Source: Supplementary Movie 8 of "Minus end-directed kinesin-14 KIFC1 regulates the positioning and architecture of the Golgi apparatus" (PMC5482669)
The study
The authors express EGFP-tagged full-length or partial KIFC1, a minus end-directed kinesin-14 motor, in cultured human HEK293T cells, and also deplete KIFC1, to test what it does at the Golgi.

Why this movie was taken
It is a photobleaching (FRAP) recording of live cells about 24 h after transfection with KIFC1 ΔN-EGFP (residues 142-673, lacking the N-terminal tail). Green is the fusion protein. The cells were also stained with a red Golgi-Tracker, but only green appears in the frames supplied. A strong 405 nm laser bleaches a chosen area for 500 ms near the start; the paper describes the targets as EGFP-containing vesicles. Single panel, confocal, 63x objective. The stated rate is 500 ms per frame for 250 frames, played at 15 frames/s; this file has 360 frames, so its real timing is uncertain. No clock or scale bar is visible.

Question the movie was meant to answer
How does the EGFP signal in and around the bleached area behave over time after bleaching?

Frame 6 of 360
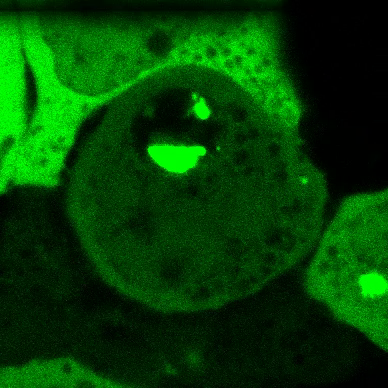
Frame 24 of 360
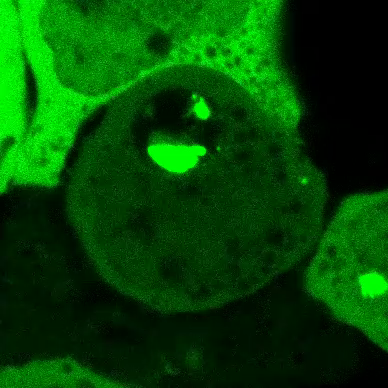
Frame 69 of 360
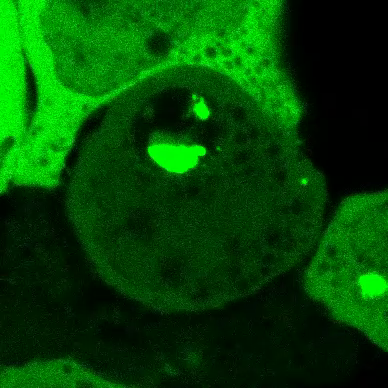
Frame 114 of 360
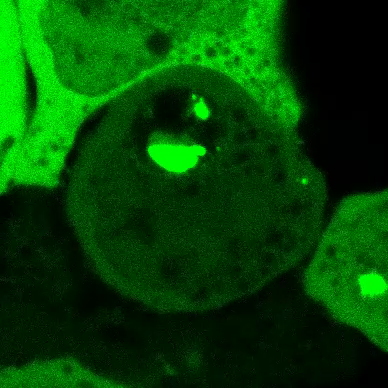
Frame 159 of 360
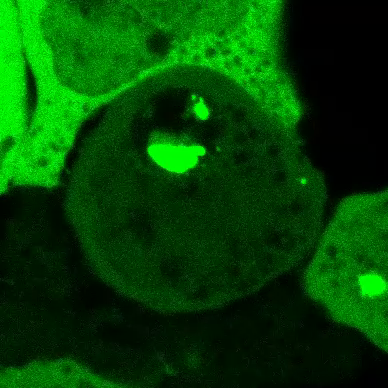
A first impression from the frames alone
The bleached main body refills as a low, even shelf up to its old border, not as a front spreading from the cut. Seen: a dim band above the cut gains signal quickly to frame 24, then slowly to about frame 249. It spans almost the full width of the old body, stops at a fixed notched edge close to the pre-bleach outline, and keeps an abrupt step against the saturated survivor. Much of the dark area beyond it is the compartment that was already dark at frame 1, so my notes' phrase 'most of the bleached area stays dark' probably understates how completely the main body refilled in space, though not in brightness. Established: recovery limited by diffusion from one side should give a broadening gradient. Recovery limited by binding, or reversible EGFP dark states, can rise evenly. Inference: a small fraction may exchange at sites through the body, perhaps with the cytosol above and below the plane, so a porous assembly is possible. Incomplete bleaching in depth could set the baseline but would not itself explain the rise.

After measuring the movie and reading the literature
Bleached protein mass brightens in place, very slightly
In one cell, the bleached part of a bright clump of truncated motor protein regained a faint glow largely in place instead of spreading from the cut edge; the first few seconds look like a GFP dye effect, also seen in the one comparison movie, and the cause of a slower rise over a minute or two, nearly absent there, could not be settled.

The tests that would settle the cause (fixed cells, an unsaturated z-stack, whole-mass bleaching, more cells) cannot be run on this file, and my own check for focus change did not clear it. What follows is one bleached mass in one cell, with one comparison movie.

A HEK293T cell expressing KIFC1 without its N-terminal tail carries a large bright mass whose upper part was bleached. The first reader saw it return as a low, even shelf reaching the old border, not as a front from the cut. Much of that is there. A shelf about 0.7 um deep lies just above the cut, inside the bleach box. It roughly doubles, with phases of 2-3 s and 50-80 s, and its notched edge stays put. In the fast phase, far rows rise as early as near rows in three of three thirds; in the slow phase, in two of three, while the right third lags. Simulated one-sided diffusion did not match both phases. Corrections: the shelf is graded from the start, covers about three quarters of the old width, and stops 0.4-0.6 um inside a displayed outline that saturation may have enlarged.

The Motor movie shows a similar fast rise in four of four regions, then almost nothing. GFP returning from a reversible dark state would do this, and the artefact is documented. The size differs between places, and in Motor the gain is mostly larger near the cut, so this is likely, not shown.

The slow phase is nearly specific to the dN movie: 1.32-1.50-fold after correction, against 0.99-1.09. It ends above cytosol brightness while most of the cell's cytosol dims more than its neighbours. Exchange of a little protein would explain this. Against it, the cytosol loss is linear, a nearby dot fades, one cut edge softens, and shelf fluctuations follow the cytosol (r = 0.74). Tilt or refocusing therefore stays open, as does slow dark-state return. I put exchange at about one in three.

Fig. 5C already plots the box mean, including the slow climb and the Motor plateau, though the text says neither construct is dynamic. It does not treat where recovery occurs. Small partial recovery in mostly immobile aggregates is known, for example 16% for alpha-synuclein. What remains new is the in-place profile in a single KIFC1 mass: a modest example of a known kind.

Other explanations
- Focus change, tilt or sag, slow phase: about 25%. For: falling dot, softening far cut edge, moving blob and right tip, linear cytosol loss, trend correlations. Against: 74% of the slow gain precedes about f150, when most shape change is still small; bottom-edge sharpness rises slightly; survivor area and the notch are steady. Shared trends alone prove nothing, as all series are monotonic. Fast phase: under 5%.
- Slow dark-state return, slow phase: about 20%. Would be in place, and the three thirds collapse to similar relative curves. Against: same fluorophore in Motor shows at most x1.09 after correction; imaging power is not stated and may differ.
- One-sided diffusion from the survivor: about 15% as main cause of the slow phase, 5% of the fast. Single-D models with a fixed mobile fraction at 0.0008-0.8 um2/s do not reproduce both the near/far timing and the two time scales. The right-third lag is what it predicts; mixtures of mobilities and 3-D geometry were not modelled.
- Glare from the survivor or incomplete bleaching: could set the graded baseline. Glare alone is unlikely, since the same cut at x 196-206 drops to about 30 counts within 6 px and has no shelf. Neither explains the rise.
- Soluble pool entering pores during the roughly 5 s bleach gap (frame 5 at 2.00 s, frame 6 at 7.32 s): may add to the baseline, not to later gain above cytosol level.

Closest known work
Nearest: PMC3152574 (opened). Alpha-synuclein aggregates over 80% immobile with about 16% recovery, attributed to smaller mobile species and their exchange with the aggregate. Same: small partial recovery in a mostly frozen mass. Differs: other protein and tag; whole-ROI curves in the passages read. Left as new: the in-place profile of a half-bleached KIFC1 dN mass, n = 1.
- PMC5482669 (source, opened): same cell, box-mean curve, no spatial analysis.
- PMC4169462 (opened): GFP photoswitching gives a false fast FRAP component; explains the kind of fast rise, not the slow one. H2B-GFP in nuclei.
- PMC5535993 (passages opened): natural fluorescent-protein aggregates unchanged 30 min after bleaching.
- PMC6037785 (passages opened): tail-deleted HSET/KIFC1 shows transient, static microtubule interactions in vitro; no cellular mass.
- PMC6451077 (abstract only): pixel-based FRAP with immobile binding sites, the formal test.
- PMC3318116 (photoswitching correction): not available.

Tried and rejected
- Moving front, by per-row timing with synthetic positive controls: none in the fast phase (3 of 3 thirds); slow-phase lag in 1 of 3.
- Focus or motion: not rejected. Lateral drift and survivor area are steady, but dot brightness, far-edge sharpness and cytosol trend with the shelf.
- Motor slow phase after dimming correction: 0.99-1.09, against 1.32-1.50 in the dN shelf; small, not strictly zero.
- Survivor glare as the shelf: rejected by x 196-206 on the same cut.
- Excess cytosol dimming as proof of exchange: linear, so not proof.
- Pre-bleach edge as a scaled copy of the shelf, to recover true brightness: no firm number.
- Pixel-wise proportionality of gain to baseline: r about 0.38, so neither proportional nor independent.

